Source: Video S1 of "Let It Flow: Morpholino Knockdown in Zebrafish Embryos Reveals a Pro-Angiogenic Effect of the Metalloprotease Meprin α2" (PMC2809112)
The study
The authors inject antisense morpholinos into one- or two-cell zebrafish eggs to knock down each of three secreted or membrane-bound proteases (meprin α1, α2 and β), then examine the living embryos to learn what each protease does in development. Controls are uninjected wild-type embryos and embryos given a standard morpholino with no zebrafish target.

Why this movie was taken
It shows a living meprin α2 morpholino embryo, first in bright field and then in fluorescence. The fluorescence is microangiography: at about 2 days post fertilization, anaesthetised embryos received TRITC-dextran (a normally red fluorescent dye) through the posterior cardinal vein, so the dye marks the space inside vessels that it reaches. The morpholinos carry a green fluorescein tag, which may also be visible. The caption mentions a wild-type comparison; whether and where a wild-type fish appears is unsure. The file opens with a title card and ends with a credits card. Frame interval, playback speed and scale are not stated.

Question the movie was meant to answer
What do the body, heart and dye-filled vessels of a living meprin α2 knockdown embryo look like, compared with wild type?

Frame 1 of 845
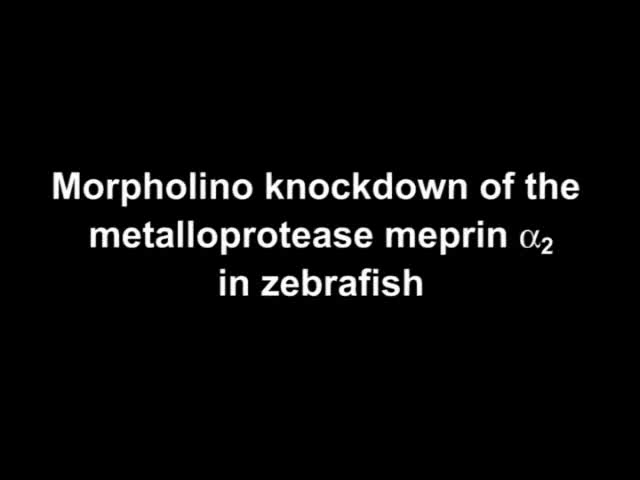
The system is a living zebrafish embryo at about two days of development, when a beating two-chambered heart should already be driving blood through a closed loop. In wild-type fish of this age, the ventricle pumps blood through the aortic arches into the dorsal aorta. Some of it passes through intersegmental vessels between the muscle blocks, and it returns through the caudal and cardinal veins, crossing the yolk to reach the atrium. Endothelial cells build these tubes under the guidance of VEGF and the surrounding matrix.

Meprins are zinc metalloproteases of the astacin family. In other work they cut matrix proteins and signalling molecules, so meprin α2 could plausibly influence vessel growth. The morpholino lowers production of the protease from the first cell divisions, so any defect may reflect early as well as later roles. Injected TRITC-dextran will test which vessels are open and connected to flow; an unfilled vessel could be missing, blocked, or simply unperfused because the heart pumps weakly. Off-target morpholino toxicity or general delay could also mimic a specific defect.

Only the title card naming the meprin α2 knockdown is showing, so the embryo's body, heart and circulation cannot yet be judged.

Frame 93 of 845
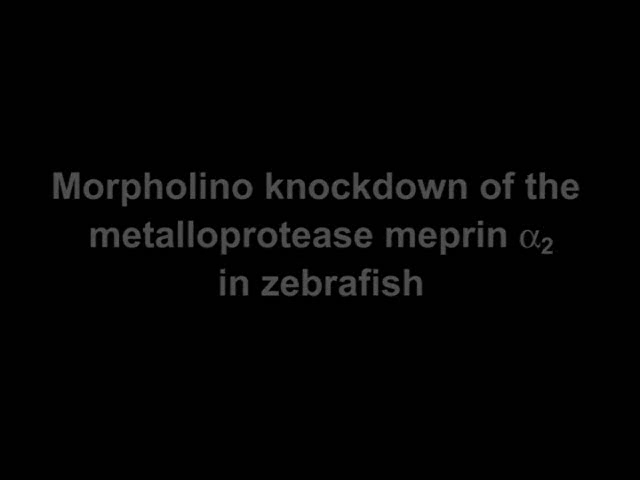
The embryo has not yet come into view, so this interval says nothing about how meprin α2 knockdown affects its body, heart or vessels; the title card is only fading out. None of the possibilities raised earlier, whether missing, blocked or unperfused vessels, or a general delay, is strengthened or weakened.

When the bright-field view arrives, the heart and blood cells will be the most useful things to read first. A beating heart with no moving blood cells would point to a vessel or blood defect, whereas a weak or stretched heart with fluid swelling around it would make poor filling of distant vessels a likely consequence of low flow. Body length, tail curvature and head and eye size will help separate a vascular problem from broader disruption of development.

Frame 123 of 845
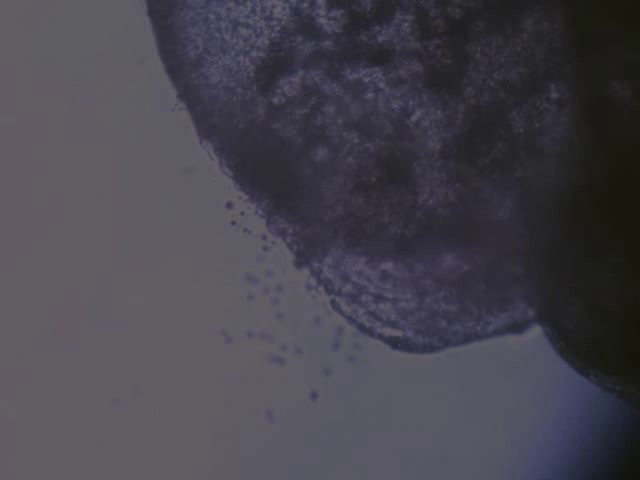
The meprin α2 knockdown embryo comes into view from its ventral front. The large granular, mottled mass is probably yolk, packed with light-scattering granules and crossed by dark patches that may be pigment cells on its surface. The dense tissue across the notch is probably the head, and the rounded bulge between them the pericardial region that houses the heart. The head lies at the dim edge of the illumination, so its darkness says nothing yet about dying cells, and I cannot pick out an eye, brain folds or separate heart chambers.

Small round bodies lie just outside the roughened skin over the yolk near the bulge. They may be cells or fragments shed from damaged skin, or blood cells that have leaked out, but loose debris is also possible. Such damage could follow loss of the protease, morpholino toxicity or handling.

The view is still fading in and cannot yet show whether the heart beats or blood moves, so the flow question remains open.

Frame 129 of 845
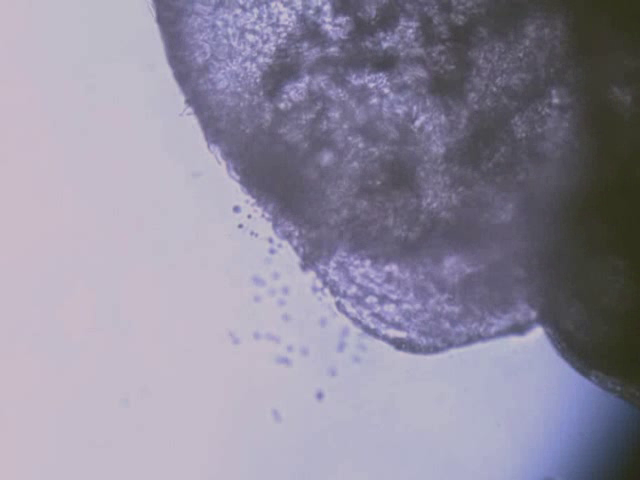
The knockdown embryo does not move as a body here: its yolk, skin, bulge and the small bodies outside all shrink by the same factor toward one point, so this is the view zooming out and not tissue being pulled by muscle or heart. Because the bodies keep their exact spacing from the skin, they are neither streaming away nor being released.

The one possible sign of life is inside the bulge, where the contents shift slightly in a single step while the yolk beside them does not. A heart wall moving under the skin could do this, but one small step during the fade-in is too little to call a beat.

The bulge holds curved rows of rounded, cell-like bodies under a thin covering. This weakens a simple fluid-filled pericardial swelling there; separate heart chambers and moving blood are still not identifiable.

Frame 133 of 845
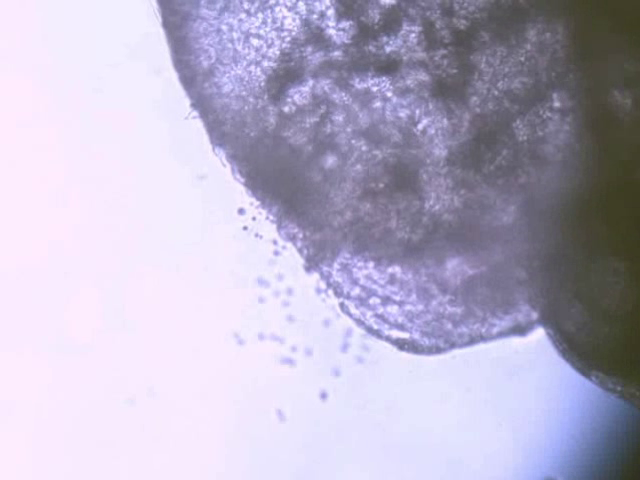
The knockdown embryo shows no movement of its own over this short interval. Everything in view, including specks well away from the skin, continues to shrink evenly toward the head end as the view zooms out, so no contraction of heart or body wall and no settling of the embryo is needed. The distance moved simply grows with distance from the centre of the zoom, which makes the outer yolk surface appear to travel furthest.

The rounded, cell-like bodies in the bulge keep their arrangement and do not stream past one another. Only four frames have passed, so this gives no sign of circulating blood but cannot exclude a beating heart either. The small bodies outside hold their places, and nothing here separates shed cells from debris.

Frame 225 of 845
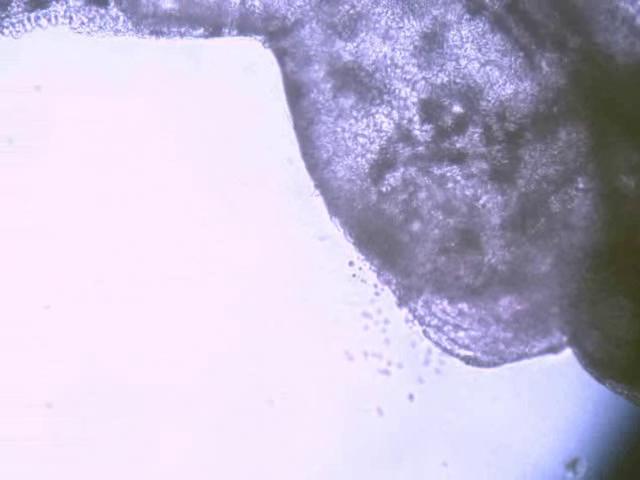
The knockdown embryo's heart region is moving, so its heart muscle is probably contracting. Inside the bulge a pale, slightly blood-tinted patch on the head side brightens, fades and brightens again, and the curved rows of rounded bodies on the yolk side shift a little and swing back. The skin over the bulge, the yolk and the small bodies outside show no such movement, which argues against the whole embryo rocking. Movement that reverses within a fixed outline fits a heart wall filling and emptying better than free cells streaming past. Each new view of the bulge comes only about every nine or ten frames, so a beat rate cannot be read.

As the view widens, the granular mass narrows abruptly into a thinner stretch, as the yolk ball does where it meets the yolk extension and tail. This supports reading it as yolk, with the head on the far side of the bulge. The bodies outside keep their spacing, giving no sign of active leakage, though their origin remains unknown.

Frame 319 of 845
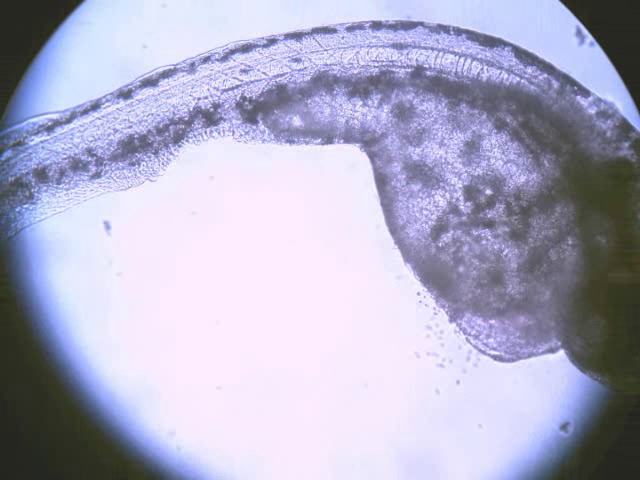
The knockdown embryo has built a recognisable body axis, so loss of meprin α2 has not blocked basic trunk formation. As the view widens, a continuous notochord appears, with large vacuolated cells stacked along part of it, and oblique boundaries separate the muscle blocks. Pigment cells line the back and the ventral trunk, so neural crest cells have migrated and made melanin. Together these argue against a severe general delay, though not a mild one.

The shape is still abnormal: the trunk arches over a bulky yolk with the tail bending ventrally, the yolk extension looks short, and the fin fold behind it is ruffled. Poor axis straightening or altered matrix could explain this, as could morpholino toxicity. The head's darkness is partly lost illumination, so it does not establish cell death.

The heart region keeps moving: the pale patch inside the bulge brightens and fades again while the yolk and skin around it stay put. The trunk shows no movement of its own, and no blood cells can be followed along it, so flow beyond the heart remains untested.

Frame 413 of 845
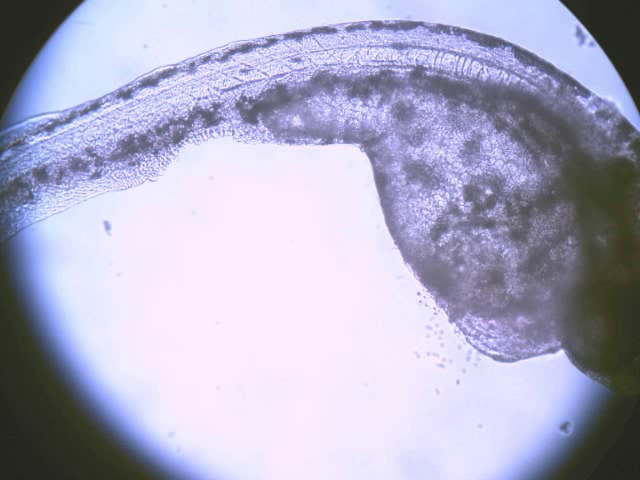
The knockdown embryo's heart region moves while the rest of its body lies still. Inside the bulge, the pale patch and the rounded bodies change shape in steps early and late in this interval, whereas the yolk, skin, muscle blocks and tail do not. Anaesthetic explains that contrast well, because at usual doses it silences body movement while leaving the heart beating. Through the middle, while the on-screen label names the meprin α2 knockdown, the picture is held, so the pause there is not a stopped heart. The steps are too widely spaced to give a beat rate or to show whether the stroke is strong.

Blood cells are not seen moving beneath the notochord, where the main trunk artery and vein run, but pigment covers much of that path and fine movement is lost in the coarse image. A moving heart without visible trunk flow leaves weak output or closed vessels both possible. The small bodies outside the yolk neither spread nor multiply, so ongoing leakage still has no support. Whether the vessels are open remains for the dextran to test.

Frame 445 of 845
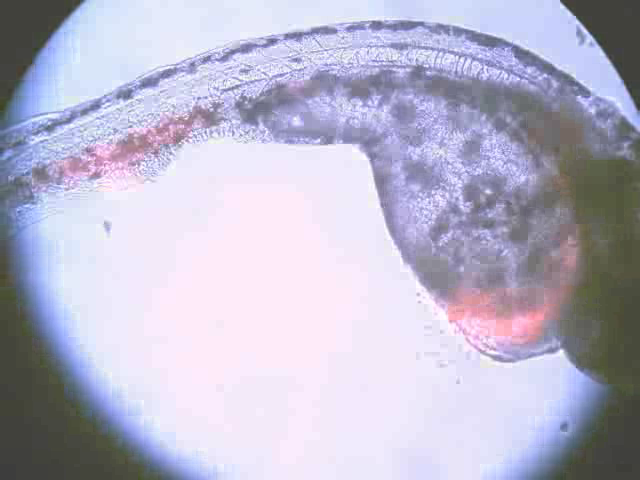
The TRITC-dextran now begins to map the knockdown embryo's vascular space, with most signal at two ends: the pericardial region and the ventral tail behind the yolk extension. These patches brighten in place as the bright-field view cross-fades into fluorescence, so this is not dye being pumped in.

In the bulge, dextran overlies the same inner part whose contents were moving in bright field, and leaves much of the outer rim dark. That fits dye inside a beating heart or its venous inlet within a pericardial space, although some pooled or leaked dye is possible. A band continues up the yolk–head border, where the common cardinal vein would carry blood to the heart. Because dye entered through the posterior cardinal vein, signal here suggests that at least one route toward the heart was open.

The tail patch is broad and ragged, probably caudal vein plexus or dye pooled by injection or leakage. Little signal joins the two regions, and no intersegmental vessels stand out, but the bright-field overlay and pigment could still hide them.

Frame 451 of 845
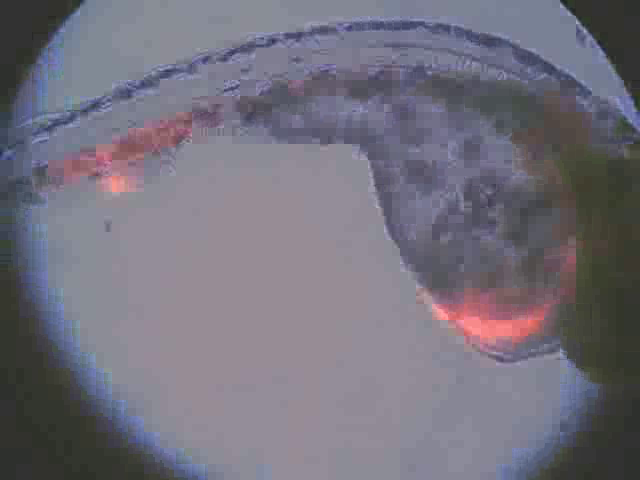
The knockdown embryo holds its dextran in more distinct compartments than it first seemed, as fading bright-field light unmasks signal already in place. In the bulge the dye forms a crescent that lies over the moving heart tissue and extends along the yolk's flank away from the head. The heart is therefore probably part of it, perhaps continuous with the broad venous inflow over the yolk; separate chambers cannot yet be drawn. The head-facing part of the crescent dims relative to the rest, which could be the start of a contraction or the changing overlay. Dye in the pericardial space is still possible, although the outer part of the bulge stays mostly dark.

The tail patch I described as one ragged area resolves into a band, probably the caudal or posterior cardinal vein, and a compact spot below it, near the ventral body edge or fin fold. The spot is probably dye leaked at the injection puncture, so it is weak evidence for fragile vessels.

Faint dye traces the dorsal yolk border, hinting at a link between the two ends. Intersegmental vessels remain unseen, but bright-field light still overlaps the trunk.

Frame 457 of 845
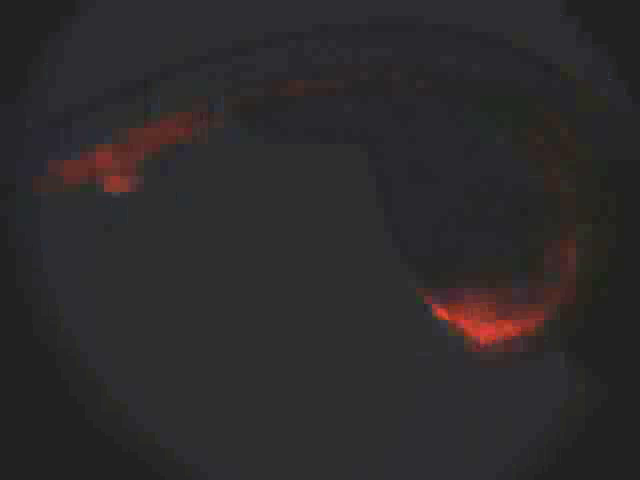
The knockdown embryo's dextran now reads as one dim path: from the tail band, along the dorsal yolk border just beneath the notochord, down the yolk–head boundary and into the bright crescent. With bright-field light almost gone, the middle stretch is patchy but traceable. It could be the venous route from the posterior cardinal vein to the heart's inlet, or the dorsal aorta, which runs in almost the same place.

No intersegmental vessels rise between the muscle blocks, no second axial vessel can be resolved beside the line, and no vessel pattern appears in the head. The heart may be moving little blood onward, or the branches may be missing or closed. The image is still dim and coarse, so faint vessels could be lost.

The crescent's head-facing part dims and narrows while the part beside it brightens slightly, leaving the arc pointed. With movement already seen in this region, a heart contraction shifting dye from one part to the next is the simplest reading, although the cross-fade and coarse image exaggerate outline changes.

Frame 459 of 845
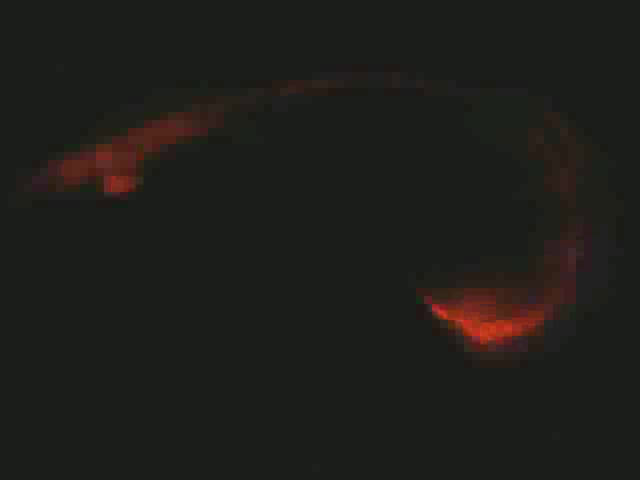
The knockdown embryo keeps its dextran in the same path, and now that the bright-field light is gone, overlay can no longer explain the empty territories. No intersegmental vessels rise from the trunk line and the head shows no vessel network. This strengthens the case that dye is not reaching these beds in detectable amounts, although the coarse image could still lose thin vessels. The line narrows from the broad tail band to a faint thread along the mid-trunk, which could mean a slender, poorly filled axial vessel or one lying deeper or under pigment.

Missing branches and a weakly pumping heart remain equally possible, since both would leave dye concentrated in the crescent beside the yolk.

The crescent's head-facing part stays narrow, as a contracted heart lobe would, and regains at most a trace of its brightness. That change is too small in this coarse image to show refilling by itself. Dye is not seen advancing along the path.

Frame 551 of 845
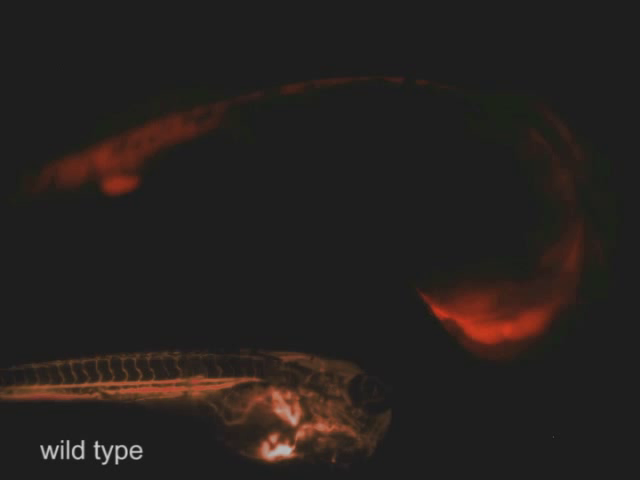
The knockdown embryo's heart contracts and refills in fluorescence. The head-facing lobe of dextran widens gradually, narrows abruptly by about a third near frame 509 while the lobe beside it brightens, then refills over the next few updates. Neighbouring chambers, or parts of one heart tube, exchanging blood would do this. From about frame 537 the picture is held, so the later stillness is not cardiac arrest.

A wild-type fish, shown as a single unmoving picture, now shows what a connected circulation does with TRITC-dextran. Dye fills two parallel axial vessels, probably the dorsal aorta and posterior cardinal vein, intersegmental vessels rising at regular intervals to a line along the back, head vessels and bright compartments around the heart and yolk.

The knockdown embryo lacks this ladder even in the sharper image. Its trunk has one thin, interrupted line, its tail band is broad and mottled, and two short streaks near the trunk–head bend suggest a little filling there, but no head network. The trunk dye does not pulse. A stopped heart no longer explains this; missing vessels and a weak or poorly directed beat still do. The wild type's well-shaped jaw and small yolk suggest it may be older, so some contrast could reflect stage.

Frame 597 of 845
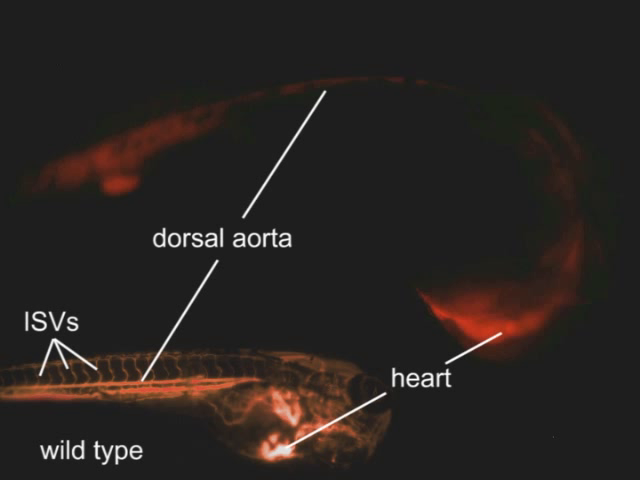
The knockdown embryo's heart contracts again. After a held picture, the head-facing lobe of dextran swells slightly, then near frame 593 it narrows by more than a third as the lobe beside it brightens. The trunk line and tail do not change with it, so the stroke moves dye within the heart region without a visible pulse beyond it. The wild-type picture is motionless.

The authors' labels name the knockdown embryo's thin trunk line as the dorsal aorta and its crescent as the heart. I had leaned toward a venous path, so that reading now looks wrong or at least incomplete. If the line is the aorta, dextran got into the arterial side, which weakens the idea that it simply stalled before the heart. The intersegmental vessels (ISVs), labelled only in the wild type, normally sprout from the aorta, so their absence along a filled stretch favours missing or closed branches. Weak pressure could still leave them empty, and dye might have entered the aorta backward through the tail loop.

The knockdown embryo shows one interrupted axial line where the wild type has two continuous vessels. Its crescent has at least two parts that fill in opposition, so it is not a featureless pool, though atrium and ventricle cannot be assigned.

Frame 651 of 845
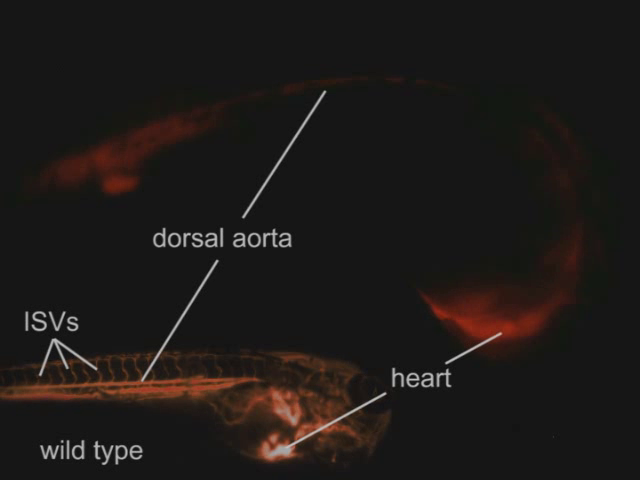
The knockdown embryo's heart goes through another cycle. Its head-facing lobe refills with dextran over the first few updates, stays wide, then narrows again near frame 649, just as the fade begins, while the lobe beside it keeps its share. The contractions are spaced fairly evenly in the footage, which suggests a regular beat, but updates this sparse could hide faster beats and the playback speed is unknown. The thin aorta and tail keep the same dye throughout. Both fish finally dim together with the labels, so this is the view fading out, not dye clearing or leaking away.

The wild-type fish is a held picture, so it shows what filled but not how its heart beats; stroke or rate cannot be compared.

The knockdown embryo thus has a contracting heart, a partly filled aorta without visible intersegmental branches, and dye gathered at the heart and tail. Failed sprouting or lumen opening would explain this, but so would low pressure from a weak or poorly directed stroke. Separating them would need endothelial cells labelled independently of flow, and a rescue or second morpholino would test whether the defect is specific to meprin α2.

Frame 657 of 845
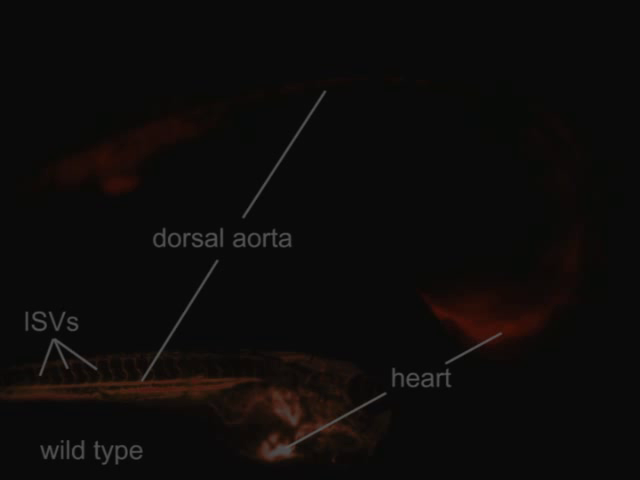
The knockdown embryo's head-facing heart lobe stays narrow while the view fades, and it becomes too dim to follow another refill. Dextran in both fish dims together with the labels, so no clearance or leakage is seen.

The fade does show how unevenly the vessels hold dye. All of them dim in about the same proportion, but the knockdown embryo's aorta was so faint to begin with that it almost disappears while its heart-region crescent and tail band persist. The wild-type fish's intersegmental vessels, which are narrow and so contain little dye, were always much fainter than its aorta and vein but can still be traced.

I therefore put too much weight on the empty branches along the knockdown aorta. In the wild type the branches reach only roughly a quarter of the axial brightness; the same share of the weak knockdown aorta would lie close to the empty background and could be lost. Exposure may also differ between the two fish. Missing sprouts, closed lumens and poor perfusion all remain possible; the firmer finding is that little dye occupies the knockdown trunk compared with its heart region and tail.

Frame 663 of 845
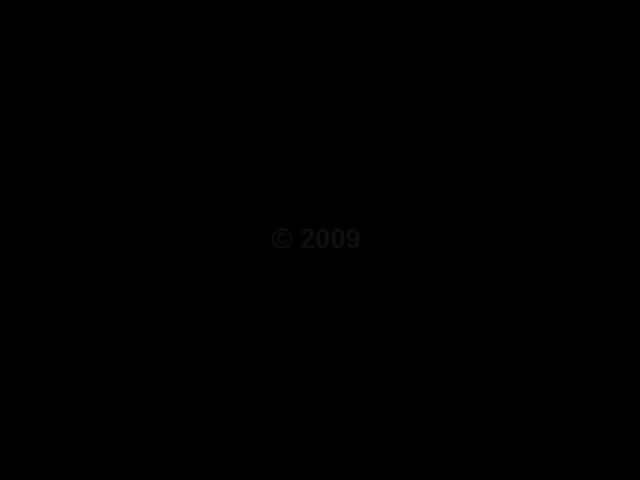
Neither fish is in view any longer: the credits are beginning to appear, so the loss of dextran signal marks the end of the footage and says nothing about dye clearance or circulation.

The movie leaves a meprin α2 knockdown embryo that formed a notochord, muscle blocks, pigment and a contracting heart, but has an arched body, bulky yolk and poorly filled trunk circulation. Dextran occupied its heart region, tail and, faintly, the labelled dorsal aorta, with no detectable intersegmental ladder like the wild type's. Impaired vessel growth or lumen opening after loss of the protease is plausible, perhaps through altered matrix or growth-factor processing, but weak or poorly directed cardiac output could give the same pattern.

The knockdown heart was seen to contract and refill, yet no dye or blood was seen advancing along the trunk, and the wild type was a still picture with no beat to compare. With one knockdown embryo, a possible stage difference and no rescue here, the movie shows reduced dye filling rather than proving that vessels are absent or that the effect is specific to meprin α2.

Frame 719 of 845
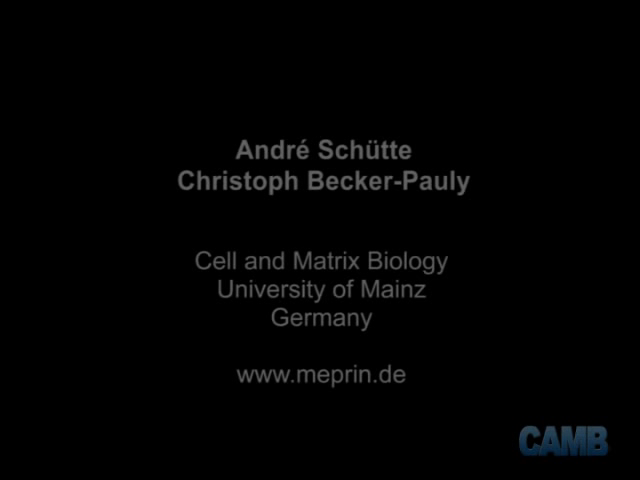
Neither embryo is in view during this interval, only the credits, so the knockdown and wild-type circulations gain no new evidence and the earlier conclusion stands: the meprin α2 knockdown embryo's trunk held little dextran, for reasons the movie cannot settle.

The open question is still whether endothelial cells failed to build the intersegmental vessels or built them without receiving enough flow to fill them. In other zebrafish work, these sprouts leave the aorta and reach the back even when the heart does not beat, because VEGF signalling rather than blood pressure drives their early growth. An endothelial reporter would therefore be informative: absent sprouts would favour a defect in vessel growth, whereas normal but empty ones would point toward poor lumen opening or weak pumping. Stage-matched controls would also be needed to exclude a general delay.

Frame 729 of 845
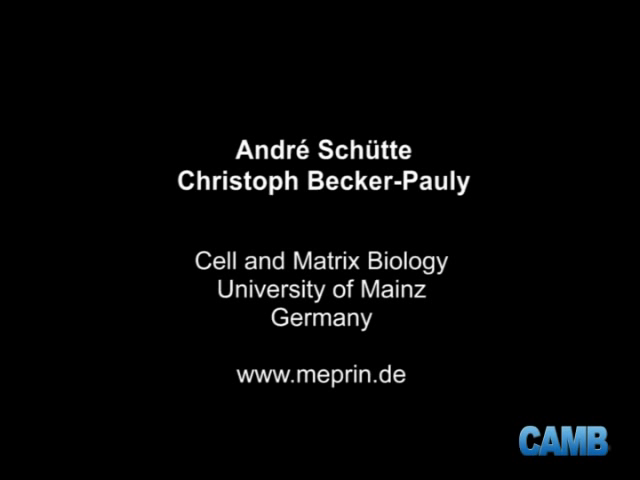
Neither embryo is in view while the credits finish appearing, so this interval adds nothing about the heart or vessels of the meprin α2 knockdown or the wild type. The conclusion stays where it was: the knockdown embryo built a notochord, muscle blocks and pigment, but its trunk held little dextran, with no detectable intersegmental ladder.

One limit of that comparison is worth keeping in mind. Dextran entered through the posterior cardinal vein, so filling depends on a successful injection as well as on the embryo's own vessels and pumping. In an arched, misshapen embryo the vein is probably harder to hit, and dye lost into surrounding tissue could leave distant branches empty even if they were open. The broad tail signal might partly reflect this. Following blood cells through the trunk in several uninjected knockdown embryos would test flow without that complication.

